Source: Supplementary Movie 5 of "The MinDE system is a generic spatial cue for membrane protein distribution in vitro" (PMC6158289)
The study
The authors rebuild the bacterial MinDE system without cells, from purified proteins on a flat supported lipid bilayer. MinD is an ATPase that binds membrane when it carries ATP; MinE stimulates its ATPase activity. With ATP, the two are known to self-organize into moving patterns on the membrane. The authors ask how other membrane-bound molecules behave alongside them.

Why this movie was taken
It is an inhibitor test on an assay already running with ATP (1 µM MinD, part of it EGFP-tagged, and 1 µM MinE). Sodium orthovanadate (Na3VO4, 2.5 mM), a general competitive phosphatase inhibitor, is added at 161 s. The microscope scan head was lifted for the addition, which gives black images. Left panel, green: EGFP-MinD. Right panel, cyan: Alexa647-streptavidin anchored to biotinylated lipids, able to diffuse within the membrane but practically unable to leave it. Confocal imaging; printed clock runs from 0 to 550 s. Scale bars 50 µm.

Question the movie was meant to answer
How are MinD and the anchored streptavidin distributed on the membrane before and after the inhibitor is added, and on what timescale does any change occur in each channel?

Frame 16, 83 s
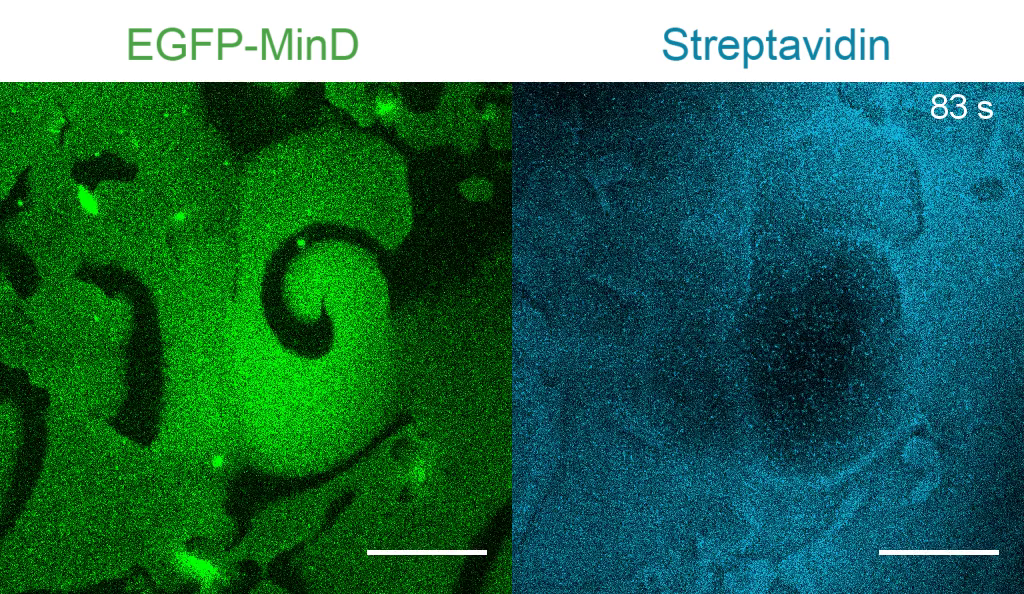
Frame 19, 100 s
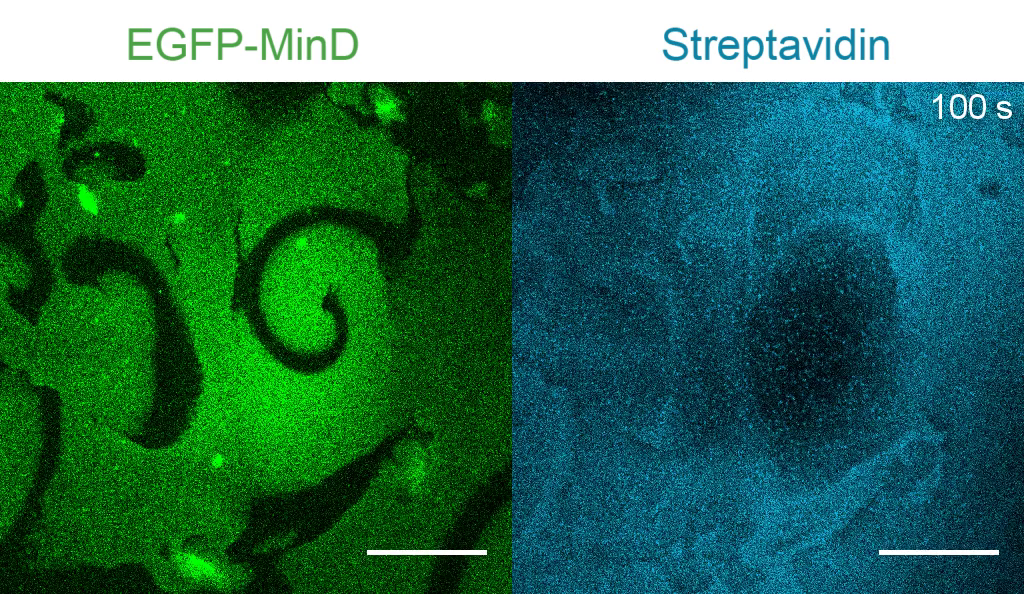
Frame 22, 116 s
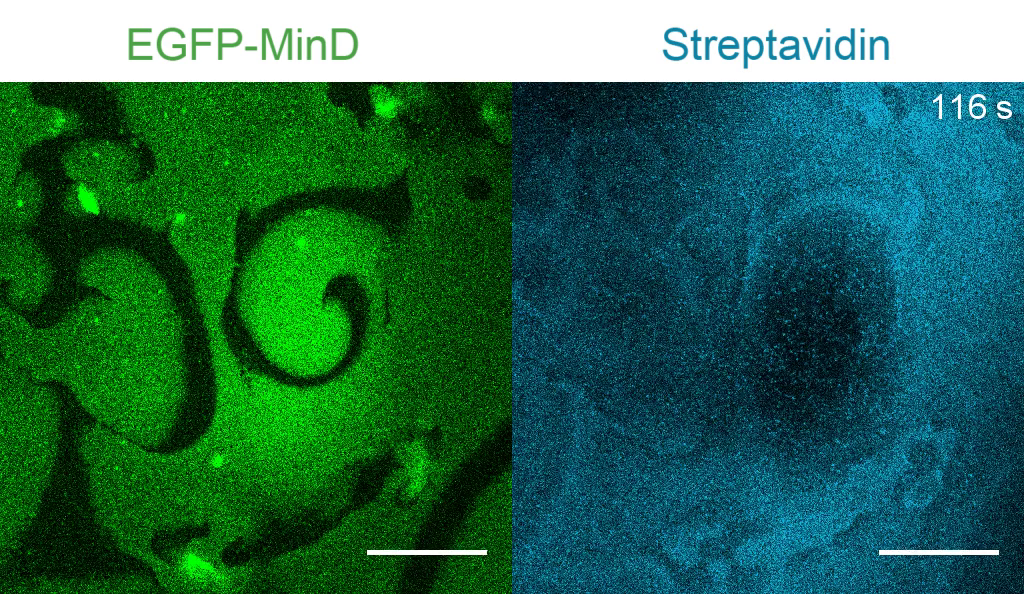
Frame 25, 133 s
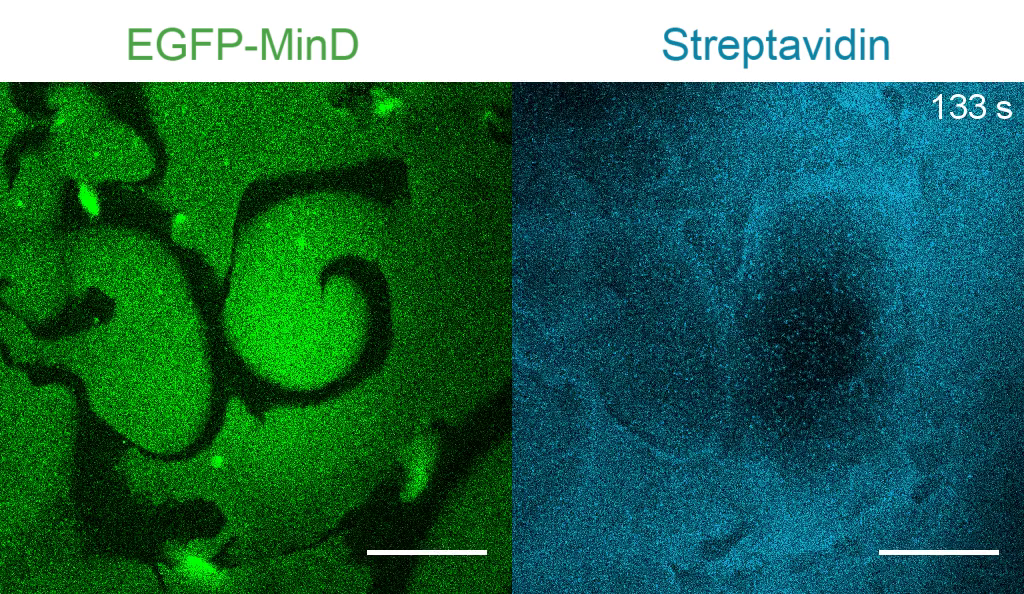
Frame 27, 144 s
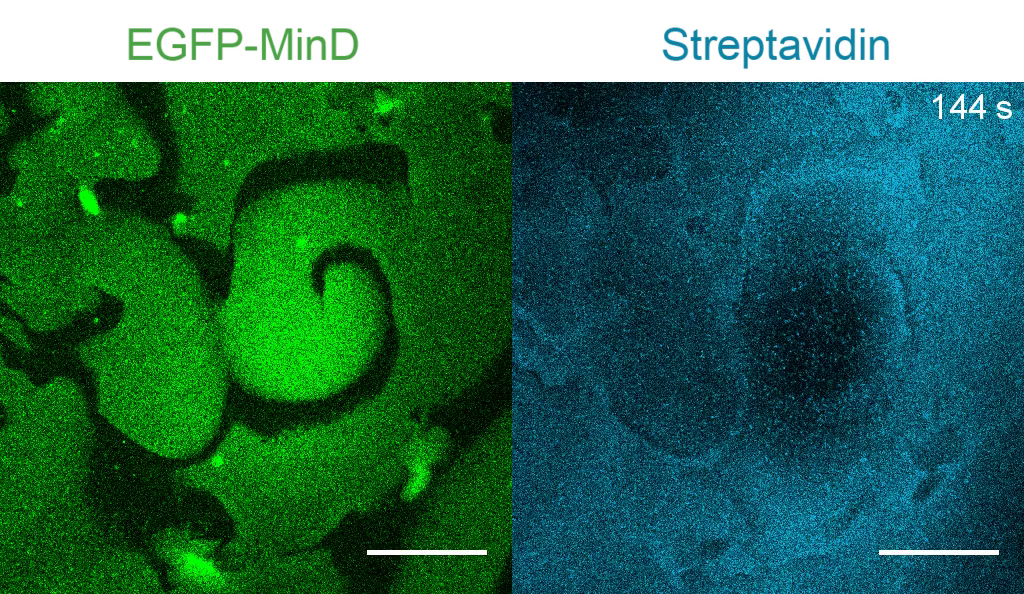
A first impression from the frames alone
Streptavidin has a fast edge response and a slow deep depletion that decouple when MinD leaves. Seen: streptavidin lines and faint enrichments follow MinD-poor gaps within seconds and blur as MinD leaves (172-178 s). The depletion wider than 50 µm stays beneath MinD-poor gaps during rotation, survives MinD loss and is still faintly present at 550 s. Inference: the fast part is local displacement by bound MinD; the slow part is net outward transport accumulated over many waves and erased only by lateral diffusion. A net ratchet would need an asymmetry between MinD's binding and release fronts.

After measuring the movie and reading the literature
Min waves sweep an anchored protein away
Min protein waves slowly clear a lipid-anchored protein from the centre of a spiral, and when the waves are stopped the fine pattern blurs in seconds while the wide hole fills over minutes, as ordinary sideways diffusion would do; the paper already reports this.

What could not be tested comes first. There is no FRAP, I found no buffer-only control movie, mass balance was swamped by brightness drift, and the vanadate decay is one spiral in one movie.

Streptavidin held by lipid anchors can move sideways but hardly leave the membrane. Here a MinDE spiral has already cleared it from a core wider than 50 µm. MinD at the core swings more than twofold, yet streptavidin there stays at 65-70 units and is only 7.6% brighter in MinD-poor moments. Thin streptavidin bands nevertheless follow the MinD gaps. After vanadate most MinD leaves within 20-40 s. The fine anticorrelation falls from about -0.5 to -0.03 by 178 s, while the hole persists: core/surround is 0.32 at 178-200 s and 0.73 at 517-550 s. The observation is confirmed.

The two timescales need not mean two erasing processes. Diffusion run forward from the post-vanadate image fits best at 0.75-1.5 µm²/s in five of five time windows, and three of three pattern sizes give 0.75-1.25. Relaxation time grows with the square of length, so narrow bands blur in seconds and a broad hole takes minutes. The match is rough: fixed features had to be removed for the finest pattern, without which the fit was poor, and a slow tail remains.

How does the hole arise? Movie 4 begins uniform and its large-scale contrast grows about tenfold. If waves carry cargo forward, streptavidin should fall where waves spread out and rise where they meet. It does, in eight of eight time windows (mean correlation -0.59; shifted controls near zero). Local average MinD, by contrast, predicts nothing consistent. Depletion over passes is uneven, with upward steps. Cargo in the gap peaks nearer the oncoming front in both movies. In Movie 14 both streptavidin spiral centres are depleted, while the exchangeable mCh-MTS shows no such hole at its one target centre. Transport along wave direction is thus seen as a correlation; whether the push is steric, frictional or membrane-mediated is untested.

None of this is new biologically. The paper states the seconds and the hundreds of seconds, plots this movie in Fig. 3e and Supplementary Fig. 8c, draws asymmetric net transport in Fig. 7b, and explains both kinds of gradient to reviewers. A later review repeats it. The finding is a correct rediscovery; what remains is a modest quantitative note.

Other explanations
1. Unbinding/rebinding or bleaching: bleaching would not brighten the core; the refill fits diffusion from the edges. Exchange with solution was not measured. About 3%.
2. Fixed membrane defect or illumination: core/surround goes 0.30 to 0.73 in place and Movie 4 starts uniform. Vignetting does contribute to the dim corners. About 2%.
3. Two separate relaxation processes: not required, since 3 of 3 bands and the hole give about 0.75-1.5 µm²/s; the fine-band tail leaves room for an immobile fraction. About 5%.
4. Quenching by MinD: the hole outlives MinD loss by over 300 s; the paper reports the effect with unlabelled MinDE and other dyes (Supplementary Fig. 2 legend). Below 2%.
5. Source of the bias (steric barrier, membrane change, friction from MinD): cannot be separated here.

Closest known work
PMC6158289 (source, opened): same movie, observation and interpretation. Left over: the rough single diffusion coefficient and the divergence correlation measured here.
PMC6803595 (review by the same group, opened): restates large-scale streptavidin gradients and the propagating diffusion barrier, and says a second study (Shih et al. 2019, Biophys J) also found regulation of anchored streptavidin; the passages read do not discuss the vanadate decay. Shih et al. was not found in the open collection.
PMC7986748 (opened, keyword search only): MinDE deforms membranes; no match for streptavidin or cargo.
From memory, not found in searches: a 2021 Nature Physics paper on diffusiophoretic transport by MinDE.

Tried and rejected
Time-averaged MinD level against streptavidin in Movie 4: no consistent correlation (0.21 to -0.19), so local MinD amount alone does not predict hollows, whereas wave divergence does. Mass balance in Movie 5: core +1.06 against outside -3.35 million a.u. while the field mean fell from 201 to 191, so not testable. Finest-band fit without removing fixed features: poor, redone in a check. Deepening per rotation is not visible before vanadate in this movie, where the core is steady. Two scripts failed to give output.

